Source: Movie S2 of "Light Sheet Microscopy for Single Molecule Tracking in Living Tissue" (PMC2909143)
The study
The authors build a microscope that lights the sample from the side with a thin laser light sheet (about 3 µm thick) and images it with a high-NA water immersion objective and a fast EMCCD camera. They test it on fluorescent molecules in solution and in salivary gland nuclei of Chironomus tentans larvae.

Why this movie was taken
It belongs to the tests in solution; there are no cells or tissue in it. Three panels are separate recordings of freely diffusing molecules in aqueous buffer at room temperature (100 pM according to the methods). Left: 500 kDa dextran labelled with ATTO647. Centre: ovalbumin (43 kDa) labelled with ATTO647N. Right: a 30-base oligonucleotide labelled with ATTO647N. Grey level is dye fluorescence excited at 638 nm. Recorded at 483.09 Hz (about 2 ms per frame), displayed at 30 Hz; 200 frames, so about 0.4 s if no frames were skipped. Each panel is 19.2 µm × 19.2 µm (150 nm per pixel). Images were filtered with a 3×3 Gauss kernel and contrast enhanced.

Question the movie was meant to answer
What can be seen of each of the three molecule types at this frame rate, and how do any signals move from frame to frame?

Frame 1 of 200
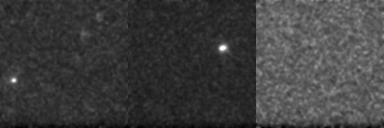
Three solutions are being filmed, with no cells: each molecule wanders by thermal collisions with water, with nothing to bind or transport it. Diffusion slows as hydrodynamic size grows, so the bulky dextran coil should move least and the compact ovalbumin and short, flexible oligonucleotide faster. From typical literature values I would expect root-mean-square steps in the image plane of roughly 0.3–0.4 µm for dextran and 0.7–1 µm for the other two in each 2 ms frame. The recording tests whether a single molecule gives enough photons in that time to be located before it moves on or leaves the thin focal layer.

At this moment one dextran particle is compact and bright, with two fainter, blurred patches elsewhere that are probably dextrans out of focus or carrying less dye. One ovalbumin signal stands out strongly, slightly elongated, perhaps because it moved during the exposure. The oligonucleotide gives no distinct spot; even the close-up holds only grain resembling filtered noise, so oligonucleotides may be present but too dim or smeared. At 100 pM, tens of molecules should occupy each illuminated volume, so the visible spots are probably a bright, in-focus minority, possibly multiply labelled or aggregated. One frame cannot yet show motion, and contrast enhancement prevents comparing brightness between panels.

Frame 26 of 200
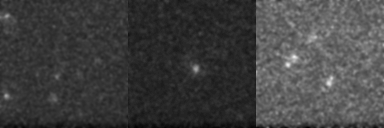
Over these roughly 50 ms, the molecules wander through the focal layer as free diffusion predicts. The bright ovalbumin moves about 2 µm in the first 8 ms, spreads into haze, is lost for about 4 ms, then returns as haze nearby and sharpens. That sequence is what one protein leaving and re-entering focus would give, although a replacement is possible. It then moves 1–1.5 µm per 8–10 ms and reverses direction, which argues against flow. A second ovalbumin visits nearer the left edge for about 10 ms.

The bright dextran moves only about 0.9 µm in its first 8 ms, consistent with its bulkier coil. It dims and can be followed for some 30 ms; the present lower-left spot lies close to where it was lost, so it is probably the original.

Oligonucleotides appear within 2 ms, so the first frame's blank field was temporary rather than a detection limit. Several can be followed from one exposure to the next, one tentatively for about 20 ms with gaps, alternating between haze and sharper spots. Each of the two close pairs now seen follows a single signal 2 ms earlier, so each is probably one molecule caught at successive positions during the exposure.

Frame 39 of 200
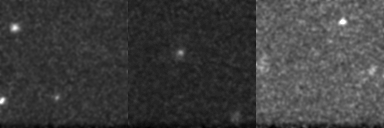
The dextrans now show the slow random walk expected of large coils. Near the lower left, two signals can be followed for about 27 ms, moving roughly 0.1 to 1 µm per 4–6 ms with changing direction and little net travel, so neither flow nor attachment is needed to explain them. A third, near the upper left, stays a faint haze in nearly the same area and then becomes a sharp, bright spot; probably the same dextran entering the focal plane.

The central ovalbumin sharpens, then blurs and almost fades out. Very faint haze bridges the next 4 ms in steps of about 0.8–1.3 µm to the current spot, so it is probably the same protein dipping out of focus, though a newcomer is not excluded. Another ovalbumin stays at the left edge for some 10 ms, and a blurred one has appeared near the lower edge.

Oligonucleotides remain brief visitors. The left-hand one goes on moving toward the left edge, turns back and is lost after another 8 ms. One near the top can be linked over 8 ms: almost stationary while it sharpens, then about 1.8 µm away in a single exposure.

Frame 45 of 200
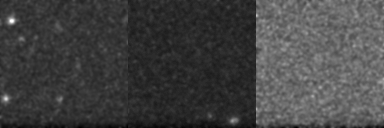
Over these 12 ms, how long each molecule stays visible follows its mobility. The two brightest dextrans, near the upper and lower left, stay traceable throughout, mostly stepping 0.1–0.5 µm per 2 ms; a fainter one flickers nearby, probably hovering at the edge of focus.

The central ovalbumin moves about 1.0 and 1.3 µm in the first two steps, drawn into a streak along its path, direct evidence for motion during the exposure. It then holds within about 0.1 µm for 4 ms, unusually still for a free protein. It drops to about half brightness without broadening and is gone 2 ms later. Bleaching or blinking explains so sharp a loss more easily than gradual defocus, but a rapid axial escape remains possible. The blurred ovalbumin near the lower edge sharpens and wanders 0.3–1 µm per step, close to the free-diffusion estimate, and a fainter ovalbumin appears beside it.

Oligonucleotides last only a few exposures. The sharp one near the top blurs with little sideways movement and is gone within 4 ms, so it probably left axially. Another, at the left edge, re-enters as haze, becomes briefly bright and compact after 6 ms, then vanishes. A faint signal on the far side also fades, and the panel is blank again, a chance gap between visitors.

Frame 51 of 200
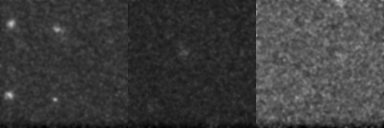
Over these 12 ms the slow dextrans stay in view while the faster molecules come and go. The dextrans at the upper and lower left keep jittering by about 0.1–0.8 µm per 2 ms and gain little net distance. Both blur around the middle of the interval, then partly recover without leaving, which fits small excursions through the focal layer rather than bleaching. Another dextran, first a faint haze about 7 µm from the upper-left one, sharpens almost in place, so it probably drifted axially into focus.

The ovalbumin near the lower edge takes several steps of about 0.5–1 µm, all in the same general direction, into the dim border of the imaged area, where it is barely visible. Its fading is therefore lateral, and bleaching or blinking need not be invoked; so short a run can be chance and does not establish flow. The fainter ovalbumin beside it becomes indistinguishable from it on the way. A faint, blurred ovalbumin then appears mid-panel, probably a newcomer.

One oligonucleotide appears as a streak about 2 µm long, probably its path during a single exposure. Only weak haze remains nearby afterward, while another signal enters at the top edge.

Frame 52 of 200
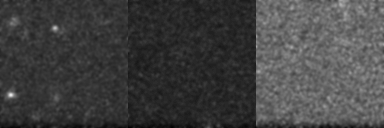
In this single 2 ms step, four dextrans can all be matched to their previous positions, because each large coil moves much less than the distance to its neighbours. They shift about 0.2–0.4 µm, close to the free-diffusion estimate, though the blurred centre of the upper-left one is less certain. Their directions differ, with one of the upper pair moving opposite to the other along the panel's width, which argues against a shared drift. Focus changes independently too: the upper-left and lower-middle dextrans blur while the other two stay sharp or brighten, probably from separate axial displacements within or out of the focal layer.

The faint mid-panel ovalbumin is lost, by defocus, blinking or bleaching. The weak signal at the lower border lies close to where the earlier ovalbumin was last seen, so it is most simply the same protein, which had not fully left.

The oligonucleotide at the top edge is now a faint, broken streak reaching about 2 µm inward, probably one molecule smeared during exposure, though two dim ones would look similar. Elsewhere its panel shows only noise.

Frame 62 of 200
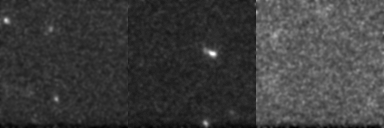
Over these roughly 21 ms, three of the four dextrans stay traceable while the fourth leaves. The upper-left dextran sharpens, blurs and sharpens again, ending about 1.1 µm away. Its neighbour wanders out and partly returns, and the lower-middle one ends only about 0.3 µm or less from its start. For steps of 0.3–0.4 µm per 2 ms, free diffusion predicts a typical net displacement near 1.1 µm with wide scatter, so all three fit. The lower-left dextran broadens before fading to haze, which favours axial escape over abrupt bleaching.

An ovalbumin flickers at the lower border in most exposures, so it is probably the one that wandered there earlier; it brightens and moves about 0.6 µm inward in 4 ms. Mid-panel, ovalbumin haze comes and goes, then a compact bright spot appears about 2 µm from it and, 2 ms later, a bright streak about 1.5 µm long lies another 2 µm on. This looks like one ovalbumin entering focus and moving fast enough to smear during the exposure, although the first jump could also be a newcomer.

The oligonucleotide at the top edge lasts another 6–8 ms, then is gone; only brief, weak signals follow.

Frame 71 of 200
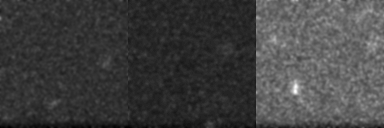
Two oligonucleotides linger near focus while most of the earlier dextrans and the bright ovalbumin escape. One oligonucleotide moves about 1.9 µm as it comes into view, sharpens almost in place, probably by axial entry into focus, steps about 1.3 µm in 2 ms, then turns back about 2 µm over 4 ms. Its present double-lobed, roughly 2 µm streak probably records movement during exposure, though two molecules remain possible. Another, dimmer one in the upper left sharpens from haze and can be followed for at least seven exposures before it fades.

The bright ovalbumin becomes compact, then broadens and dims while moving about 0.3–1.4 µm per 2–4 ms, before nearly disappearing. Gradual spreading favours axial escape over abrupt bleaching. A dimmer ovalbumin drifts as haze below it. The one at the lower edge fades within 2–4 ms, but an ovalbumin is bright there again some 15 ms later for one exposure, so the earlier protein may only have crossed the border and come back.

The upper-left dextran drifts only about 0.9 µm, enough to reach the left edge and largely leave. Its neighbour fades, flickers back and is lost; the lower-middle one survives as haze about 0.7–0.9 µm from its start.

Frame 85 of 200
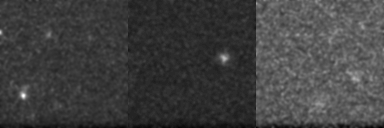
The bright ovalbumin drifts back into the focal layer, so its fading was probably axial escape, not bleaching. Its faint haze sharpens, blurs, sharpens again and broadens within about 29 ms, while it moves 0.6–1.4 µm per 4–6 ms. From its first sharp appearance it ends only about 1.1 µm away, modest for a free protein but within chance; a larger aggregate is also possible. Another signal in the same panel behaves very differently: it runs nearly 6 µm in about 8 ms, smeared along its path, and leaves at the side. That is fast for ovalbumin, while the bright protein beside it does not follow, so bulk flow is unlikely; a small contaminant such as free dye, a mislinked track or a rare run could explain it. The ovalbumin at the lower border persists for some 10 ms, then is gone.

The lower-left dextran enters as broad haze and becomes compact, stepping about 0.6–0.8 µm per 4–6 ms. The lower-middle one dims while staying within about 1 µm, and a dextran reappears at the left edge, possibly the earlier leaver.

The oligonucleotide's streak turns roughly perpendicular as it advances about 1.8 µm in 4 ms, then doubles back as a long, faint smear and a compact spot within another 4 ms, which argues against steady flow. It is then lost; later oligonucleotide signals are brief and could be newcomers.

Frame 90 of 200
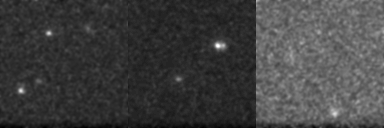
The ovalbumin stays within the focal layer for all five steps over about 10 ms, wandering about 0.5–1.2 µm per 2 ms, close to the free-diffusion estimate. It sharpens, blurs, dims and brightens again, showing that its brightness follows axial position and that bleaching has not ended its signal. Its current double lobe, about 0.8 µm apart, is probably one protein moving during the exposure, though two ovalbumins would look similar. A second ovalbumin enters as haze nearer the panel's centre, sharpens and lingers, moving 0.4–0.7 µm per step.

The upper-left and lower-left dextrans take smaller steps, mostly 0.1–0.4 µm. The upper one brightens nearly in place; the lower one ends about 0.8 µm away, with a dimmer dextran flickering beside it. The dextran at the left edge is almost gone after 2 ms, most simply by crossing the boundary.

A weak oligonucleotide near the lower edge can be linked tentatively before a sharp spot appears there; a newcomer remains equally possible.

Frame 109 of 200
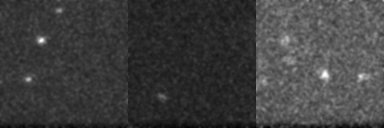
Over these roughly 39 ms, two dextrans stay in the focal layer while both tracked ovalbumins leave it. The dextrans at the upper and lower left move about 0.3–0.9 µm per 6–8 ms and end about 1.5 and 2 µm away in different directions, close to the 1.5–1.8 µm expected from free diffusion. Both are brightest midway, then soften, so they probably cross best focus. A third dextran enters near the top.

The bright ovalbumin moves about 1.2 µm in 6 ms, spreads into broad haze, flickers back dimly and is lost again, as an axial escape with brief returns would give; the second also fades through haze. The current weak ovalbumin is probably a newcomer.

Several oligonucleotides now share the layer. A broken streak nearly 4 µm long reaches the panel's edge for one exposure, but two separate spots are seen just before and just after it, so it is two oligonucleotides side by side rather than one very fast mover. The inner one stays in view. The brightest compact oligonucleotide sharpens within 2 ms from a faint haze in nearly the same place, most simply by entering focus. A fourth, in the upper part of the panel, can be followed for about 17 ms with changing sharpness.

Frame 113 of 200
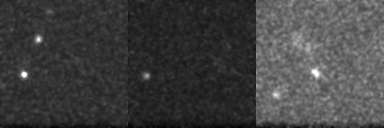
Over about 8 ms, oligonucleotides linger near focus long enough for three tentative tracks. The brightest spreads, nearly disappears for one exposure, then returns sharp and double-lobed only about 0.6 µm away. An axial excursion, blinking or a replacement could explain the gap; the preceding spread favours the first. The one near the left edge can be linked through steps of about 0.6–1.7 µm, near the free-diffusion estimate, while the upper one flickers and ends as haze. The signal farther right is gone after 2 ms.

The ovalbumin stays visible while stepping about 1.6, then 0.7–1.0 µm, all in roughly the same direction. Its net 3.9 µm exceeds the 1.4–2 µm expected; a rare run, a mislinked first step or transient drift are possible.

The two left-hand dextrans step only 0.1–0.7 µm. The lower one brightens sharply as the upper one blurs, so they cross focus independently; the top dextran fades to haze, probably leaving axially.

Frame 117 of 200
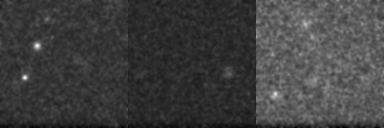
The left-hand oligonucleotide shows how little net ground a random walk can cover: it steps about 0.3–1.5 µm per 2 ms, reverses, and after 8 ms lies only about 0.1–0.2 µm from its start. Counting its previous track, it has stayed near focus for roughly 16 ms, probably a lucky stay. The brightest oligonucleotide instead broadens and dims to haze, more like axial escape than abrupt bleaching. The upper one briefly sharpens, then can be linked only tentatively.

The ovalbumin goes on about 0.9 µm in the same general direction with shortening steps of 0.6 and 0.4 µm, and turns back, by about 1 µm, only as it spreads into haze. Its whole run covers nearly 5 µm in 12 ms against the roughly 2 µm expected, so it remains a rare walk, a mislink at its start or local drift. A faint ovalbumin appears on the far side while the first is still visible, some 13 µm away, so it must be another molecule.

The two dextrans step about 0.1–0.4 µm, ending about 1.0 and 0.5 µm away, as expected for large coils. The haze of the top dextran flickers and returns, probably at the edge of focus.

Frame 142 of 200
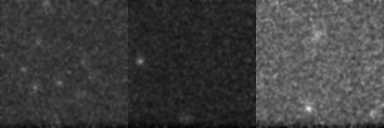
Over about 52 ms, the dextrans stay traceable, while most ovalbumins and oligonucleotides turn over. The two left-hand dextrans move about 0.3–1.3 µm per 8–10 ms and end only about 0.6 and 1.2 µm away; the top one wanders about 2.4 µm to the edge. Free diffusion predicts about 1.8 µm with wide scatter, so all three fit. The upper dextran dims, recovers and dims again, favouring axial excursions over bleaching. The lower stays bright until the last 8 ms, then dims almost in place without obvious broadening; defocus or loss of some active dyes could explain it.

Several ovalbumins visit, three at once at one point. Tentative links of about 1.3–1.8 µm per 8–10 ms match free diffusion, and the current bright one probably sharpened from haze.

The left-hand oligonucleotide travels about 3 µm along the side and is lost after some 10 ms. Later another passes nearby for about 17 ms, growing from broad haze to a ring, then a sharp spot, then haze again, which is one molecule crossing focus axially. Near the lower edge a sharp oligonucleotide is lost for about 8 ms, then a signal appears close by, blurs and sharpens again; a return is plausible, a newcomer possible.

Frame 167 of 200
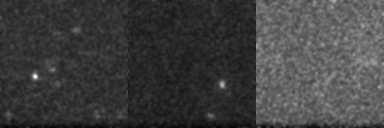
One oligonucleotide can tentatively be followed for about 27 ms, covering about 2.8, 2.2 and 1.6 µm per 8–10 ms, on the high side but within the scatter of free diffusion. Midway it becomes a dim-centred ring, as a point emitter well out of focus would, then returns sharp and double-lobed. This supports axial excursions rather than bleaching. After one more exposure of haze, an oligonucleotide appears farther off; reaching it needs two successive steps of about 2.4 µm, so it is either the same molecule on an unusual run or a newcomer. It lingers about 12 ms before fading, another on the far side fades soon after, and the panel ends blank.

A new mid-panel ovalbumin can be followed for about 35 ms; it reverses and ends only about 1.8 µm from its start. The left-hand one smears into streaks for 6 ms, returns sharp and wanders along the left edge, lasting about 27 ms. The lower-edge one comes and goes through haze for nearly 40 ms, and another then appears about 7 µm away.

The left and lower dextrans take smaller steps, up to about 1.2 µm per 8–10 ms, and end about 2 µm away. The left one is now brightest, so its earlier dimming was probably defocus, not dye loss. The upper one peaks, then nearly disappears within 8–12 ms.

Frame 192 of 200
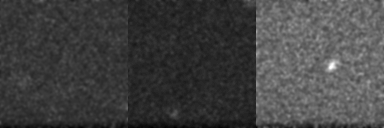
The focal layer trades occupants: the dextrans drift out while an oligonucleotide lingers. The left dextran stays traceable, moving about 0.1–1.3 µm per 8–10 ms and ending about 2 µm away, close to the 2 µm expected for its bulky coil over 52 ms. It is compact for roughly the first 17 ms, then broadens unevenly to haze, which favours axial escape over abrupt bleaching. A second dextran sharpens beside it, then fades.

The oligonucleotide sharpens out of haze with a tail about 2 µm long, probably movement during exposure, and a signal continues in every exposure for 43 ms. It swings repeatedly between broad haze and a sharp spot, as expected for axial excursions, and now lies only about 2.5 µm from its first position, modest but within chance. A second signal passes close by early on, so molecules may have swapped during the hazy stretch.

Of the two ovalbumins, the upper fades within 8 ms, while the one near the lower edge moves inward and can be linked as the single dim signal left, which fades by about 29 ms. Another appears briefly at the right edge, and the current faint one is probably a newcomer, seen intermittently for the last 6 ms.

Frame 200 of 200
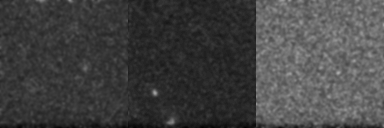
In these last 17 ms two ovalbumins occupy the focal layer as the oligonucleotide disappears. The ovalbumin near the lower edge sharpens, then stays within about 0.2 µm for roughly 4 ms before later stepping about 1.2 µm. It is probably the same protein, briefly still by chance, though a slower aggregate is possible. The second emerges from haze as if entering focus axially, and ends only about 0.8 µm from its first sighting.

The oligonucleotide blurs twice and recovers, spreading its light without losing much of it, as defocus would. It then steps about 1.5 µm in 2 ms and lies about 2 µm from its start after 10 ms, as free diffusion predicts. Its end is different: from bright and compact it falls to about three quarters of its light in one exposure and is almost gone in the next. A dye switching off partway through an exposure would give this, by bleaching or blinking, although rapid axial escape out of the light sheet remains possible.

The left dextran brightens slightly, then fades. A dim mid-panel one shifts only about 0.2–0.5 µm per 2–4 ms late on, and two others appear at the top edge. To the end, the larger dextran coil is the easiest to follow.

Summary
Each molecule wanders because water strikes it from all sides, and the size of the molecule sets how quickly it leaves the thin focal layer. Dextran coils stayed longest. Four were matched across one 2 ms step at about 106 ms (frame 52), and two left-hand dextrans were followed almost exposure by exposure through about 166–288 ms, with small, turning steps. Ovalbumins crossed faster: one streaked, paused and vanished abruptly by about 91 ms, and another faded to haze and sharpened again by about 174 ms. Oligonucleotides were mostly brief visitors, absent at the start and again near 91 ms, but several shared the layer at about 200–240 ms and a signal, probably one molecule, persisted through about 350–408 ms. Signals often passed through haze or a ring before disappearing or sharpening, so axial movement probably explains much of the turnover. Bleaching or blinking remains likely for a few abrupt losses. Reversals and differing directions gave no evidence of sustained flow, and the average drift in each panel was indistinguishable from zero. By 412 ms (frame 200) two ovalbumins were in view, the dextrans were dim or at the edge, and no clear oligonucleotide remained.

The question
Largely answered. Signals from all three molecule types, probably single particles, are detectable in 2 ms exposures and can often be linked from one frame to the next. Dextrans are the easiest to follow, with a root-mean-square step of about 0.36 µm per frame. Ovalbumins step about 0.7–0.8 µm and often blur or streak. Oligonucleotides are the weakest against noise and step about 1.0 µm, with frequent gaps. The order fits their sizes, although the faint oligonucleotide spots are located less exactly, which lengthens their apparent steps. The growth of mean squared displacement over the first few frames suggests roughly 20 µm²/s for dextran, 90–110 for ovalbumin and 140–150 for the oligonucleotide; the last two overlap within error. These are rough, because only bright, lingering molecules form long tracks, and the same treatment of a separate dextran recording at 99 Hz gives only about 9 µm²/s. Steps turn and reverse as in free diffusion. Contrast enhancement prevents brightness comparisons between panels.

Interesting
1. One signal in the ovalbumin panel ran nearly 6 µm in about 8 ms (frames 74–78), far more than the roughly 2 µm expected, while a bright ovalbumin beside it barely moved. Free dye or a small labelled fragment could do this; so could a mislinked track. Low confidence. Size-exclusion chromatography before imaging, or step-size distributions with more than one mobile fraction, would test it. The reverse, ovalbumin pauses of 0.1–0.2 µm over 4 ms (just before frame 45, and between frames 192 and 200), needs no aggregate: about one is expected by chance and two were found.

2. Only about two dextrans and one or fewer of the other molecules stood out clearly per frame, although 100 pM should place about 60 in a field 3 µm deep. Most may be dim, defocused or unlabelled, or lost to surfaces, leaving a bright, possibly multiply labelled minority. Moderate confidence that the visible ones are a subset; low for any one cause. Fluorescence correlation spectroscopy, a dilution series and counting of bleaching steps on immobilised molecules would separate these.

3. The last clear oligonucleotide lost about a quarter of its light in one exposure and nearly all in the next, whereas its earlier blurs kept most of their light. Dye blinking, perhaps quenching by nearby bases, or bleaching could explain this; fast axial escape is less likely but possible. An ovalbumin ended similarly just before frame 45. Low to moderate confidence. Imaging tethered oligonucleotides of different sequence at several laser powers would remove diffusion and reveal blinking.

